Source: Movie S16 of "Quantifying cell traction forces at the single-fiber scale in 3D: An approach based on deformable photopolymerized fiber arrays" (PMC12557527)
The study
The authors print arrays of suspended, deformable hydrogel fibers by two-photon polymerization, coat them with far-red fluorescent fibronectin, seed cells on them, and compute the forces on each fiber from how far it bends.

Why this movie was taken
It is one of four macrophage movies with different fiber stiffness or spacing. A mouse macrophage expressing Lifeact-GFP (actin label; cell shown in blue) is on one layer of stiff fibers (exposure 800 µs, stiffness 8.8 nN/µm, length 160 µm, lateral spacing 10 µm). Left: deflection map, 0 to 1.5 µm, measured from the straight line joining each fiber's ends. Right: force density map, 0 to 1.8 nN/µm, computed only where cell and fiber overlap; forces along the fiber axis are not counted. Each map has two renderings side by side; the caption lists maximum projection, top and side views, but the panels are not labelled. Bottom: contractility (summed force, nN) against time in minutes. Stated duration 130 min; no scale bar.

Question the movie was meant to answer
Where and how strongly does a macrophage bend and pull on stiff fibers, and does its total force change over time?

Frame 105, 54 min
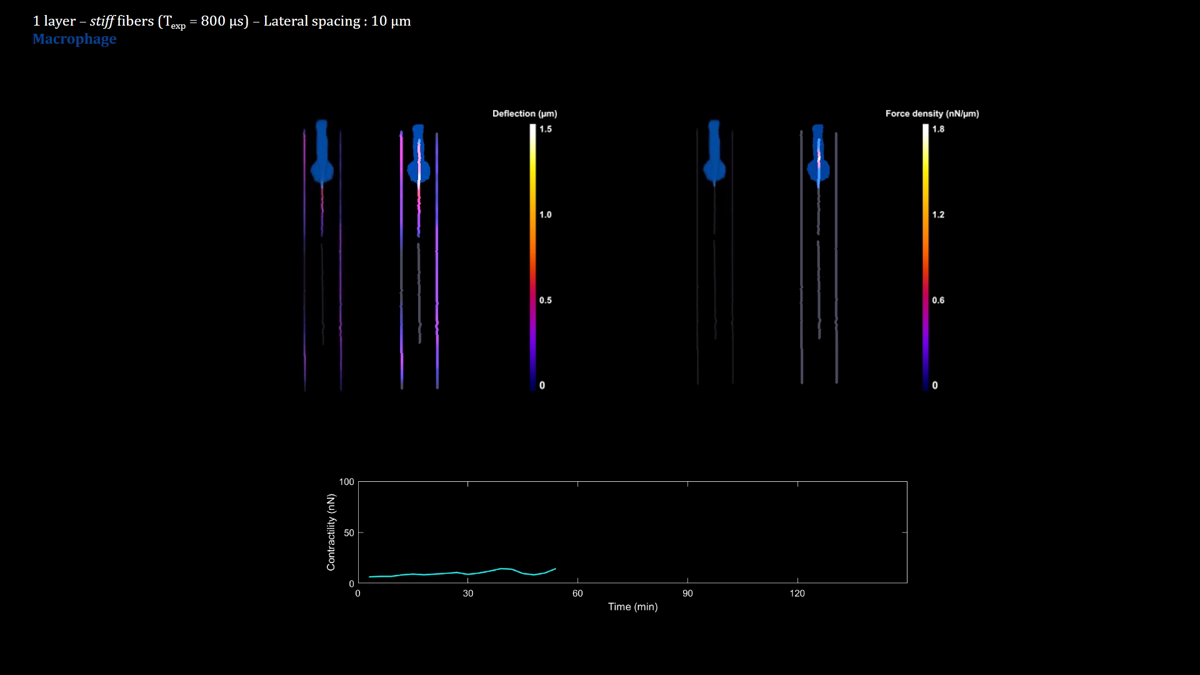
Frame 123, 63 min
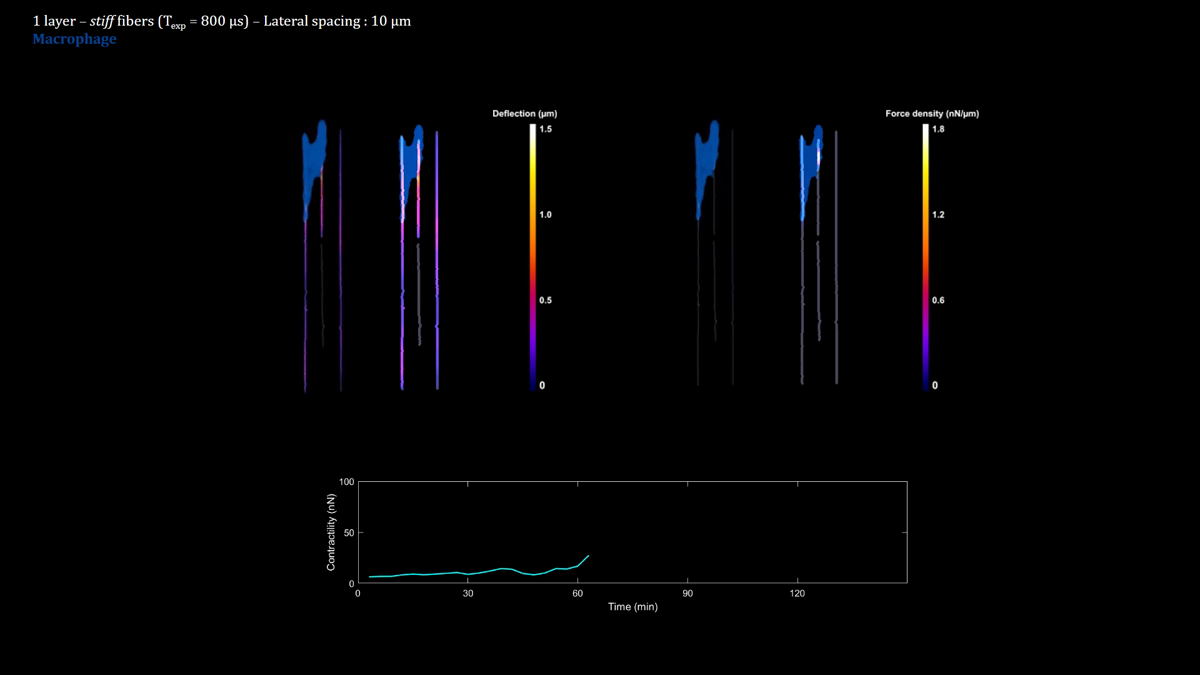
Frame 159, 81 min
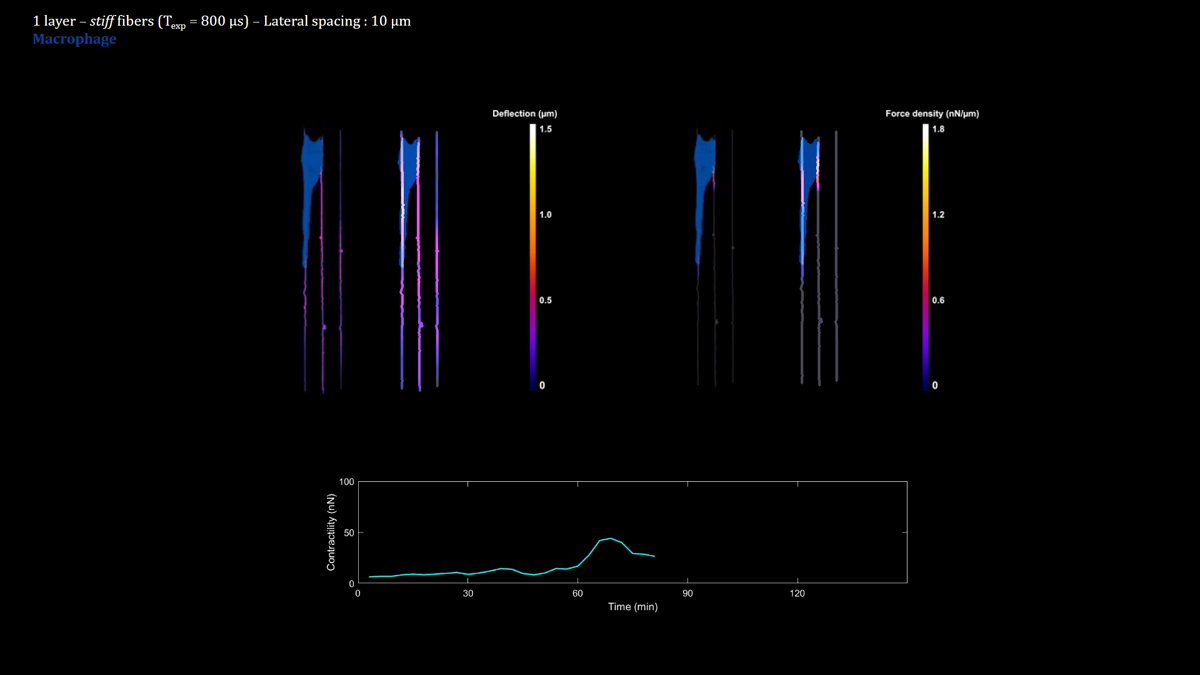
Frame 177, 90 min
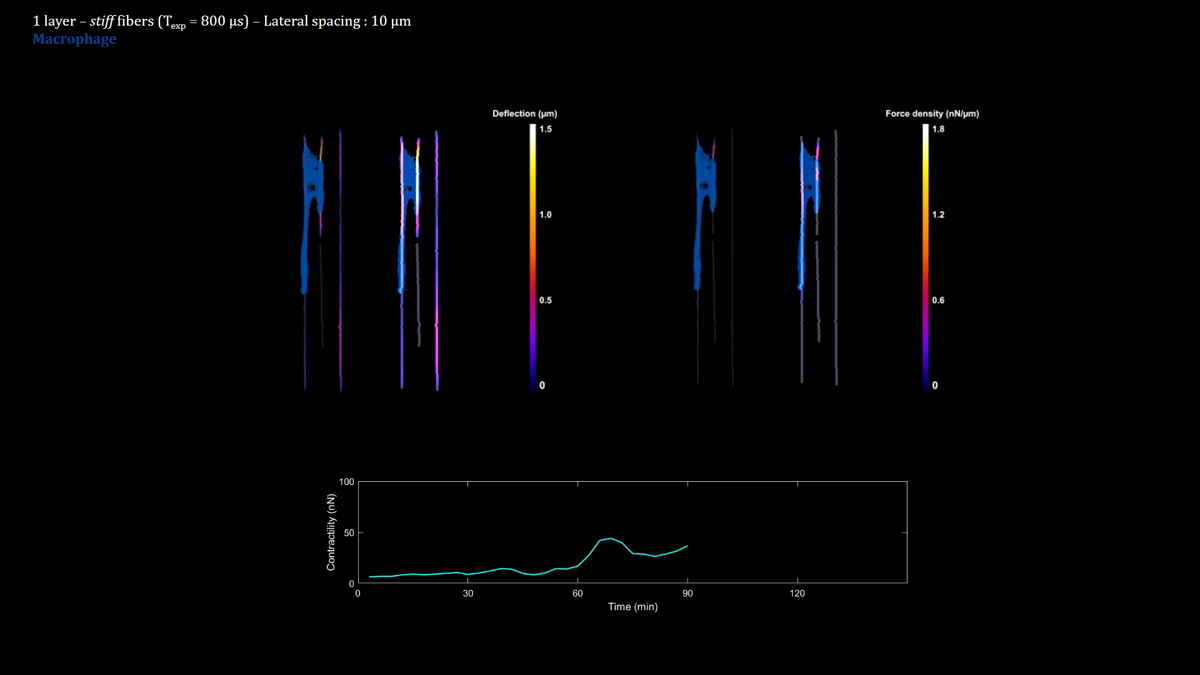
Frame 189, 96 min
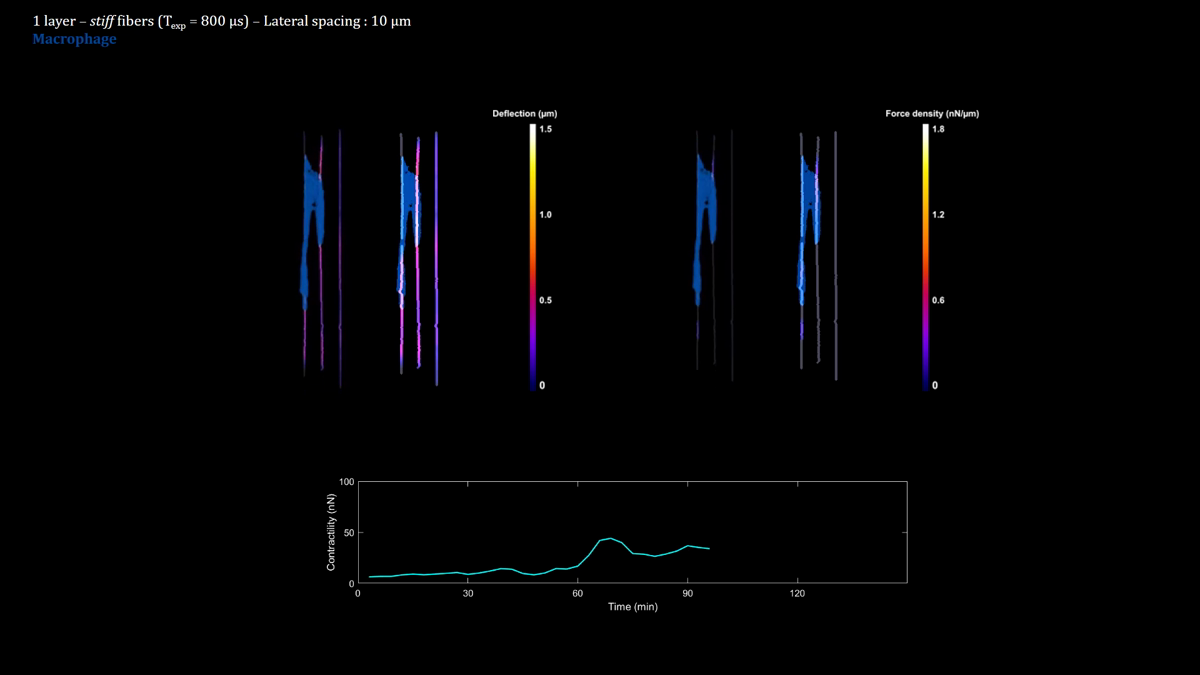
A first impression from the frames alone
A force hotspot outside the rendered cell precedes the new prong at the same place. Seen: from about 66 to 84 min the strongest force patch on the original fiber lies just outside the visible cell edge. It is strongest at 69-75 min, weaker afterwards, and creeps toward mid-span. By 87-90 min the second prong has grown through that stretch. The earlier notes treat the hotspot as inward pull and the prong as a later event. Inference: a thin adhesive process or adhesion cluster, too dim for the Lifeact rendering, may have loaded the fiber 10-20 min before bulk protrusion, so traction may mark where the cell advances next. Force was computed only where cell and fiber overlap, so a patch in bare space implies either unrendered cell material or a loose overlap mask.

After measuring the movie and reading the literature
Edge force spills slightly past drawn cell outline
The bright force patch on the fiber lies mostly under the macrophage's edge and spills about 5–8 µm past it; some spill occurs at all 14 fiber ends measured in four macrophage movies and, pooled, does not tell where the cell grows next, so a hidden scouting arm is not needed, although it is not ruled out.

The decisive test, raw Lifeact at low threshold over the overlap mask, cannot be run from these files, and I did not simulate how much spill the force grid makes. The cause of the spill is therefore inferred.

The macrophage bridges from its first fiber to a neighbour at about 57 min and pulls on both. By 69 min its lower edge on the original fiber, which had been withdrawing, pauses. The first reader saw a force patch in bare space below it and proposed a hidden process pulling there before the second prong grew.

The patch exists, but as the outer part of a larger one. One rendering paints the cell opaque over the force; the other adds colours. Unmixing the second shows force running from well under the cell to 5–8 µm past its edge, with 6–25% outside. In 3 of 5 time steps the peak is inside; in 2 clipping hides it. At 75 min the patch vanishes because the fiber's deflection is lost.

Force is solved only at nodes touching the cell, 4 µm apart for macrophages. Spill of 1.4–2 nodes here is what such a grid could give. Some spill occurs at 14 of 14 fiber ends in four movies (275 of 422 end-times), including this cell's retreating upper edge. Against this account, S14 and S15 spills reach 18 µm, beyond two nodes. At 87 min a fragmented fiber carries force 30–43 µm from the cell, so force in bare space can be plain error.

If spill marked the next growth site it should forecast advance. Pooled over 12–13 fiber ends from four cells, rank correlation with later edge movement is -0.03 to 0.06, inside the shifted null, though a weak effect could be missed. Against my reading, 2 of 3 prongs examined step by step followed strong spill, and a few single ends correlate positively. In the S15 case, however, spill came and went for about 40 min without advance.

The prong is real and crosses the same rows at 84–87 min, when the whole cell was moving toward mid-span. A thin process is not excluded: at 66–72 min the deflection plateau extends 10–15 µm past the edge, though within voxel noise. A remnant of the withdrawn edge is also possible.

The source reports peripheral and tip forces and warns of shifted peaks; Fig. 4E shows another macrophage. In fibroblasts, twines precede fiber-loading protrusions (PMC7374753). I judge this most likely ordinary edge traction with a mapping overhang.

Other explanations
1. Thin, dim process or adhesion ahead of the body (first reader), about 10%. For: the prong later passes there, deflection plateau extends past the edge, 2 of 3 prongs followed overhang, and long overhangs in S14/S15. Against: no pooled prediction of advance in four movies; overhang also at this cell's retreating upper edge at 90–102 min; peak inside in 3 of 5 steps. Needs raw Lifeact; not available.
2. Remnant adhesion or retraction fiber from the edge that withdrew at 48–69 min, about 10%. For: the edge had just left these rows; in S15 fiber 3 the edge also withdrew before its hotspot. Against: at 60–66 min almost no force lay outside. Overhang against past edge movement was not tested.
3. Fiber tracking error alone, about 5% for 69–84 min. It explains the 75-min dropout and 87-min distant patch, but the fiber is gap-free at 69, 72 and 78–84 min.
Remaining about 10%: undetermined mixture. Compatible with any: the whole cell was shifting toward mid-span (upper edge row 127 to 175 over 69–99 min), so the prong's place needs no marking by force.

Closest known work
PMC12557527 (source, opened): peripheral and tip forces and node-limited reconstruction; the edge traction here is the same kind of thing. Left as new: only a measured size of the overhang in the published maps, and that it does not forecast advance in four cells.
PMC7374753 (nearest other paper, opened by passages): fibroblasts on suspended aligned fibers send thin twines to a neighbouring fiber, which fill in and then load it. Similar thin-process-first idea; differs in cell type, direction (perpendicular to the fiber) and in force coming after visible engagement.
PMC2581916 (opened by passages): fibroblast spreading, continuous protrusion with very low traction, then a high-force phase; not a test of local force before local advance.
PMC2910478, PMC4167701, PMC9982589 (search listings only): filopodia linking protrusion and contraction, filopodial adhesion maturation, contractility on single fibers.

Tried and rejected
First colour unmixing labelled bare grey fiber as strong force because of unclean colour-bar ends; redone. S13 in-cell forces look unreliable with this unmixing; without S13 and S16, S14+S15 alone give rho -0.01 to 0.09. S16 alone gives -0.09, -0.19, -0.08, -0.02, the 6-min value just beyond its null (-0.18), i.e. if anything less advance after overhang. Pixel scales for S13–S15 were set roughly, so their lengths are approximate. Fiber bending from rendered position was pixel-quantised and lateral only; at 84 min its maximum is at rows 170–180, near the edge, but at 66 min it is at rows 190–220, outside the cell, with a fiber gap present. The map updates about every 6 frames, so mid-step frames were used. Not tested: overhang against past edge movement; simulated grid overhang; non-macrophage movies.

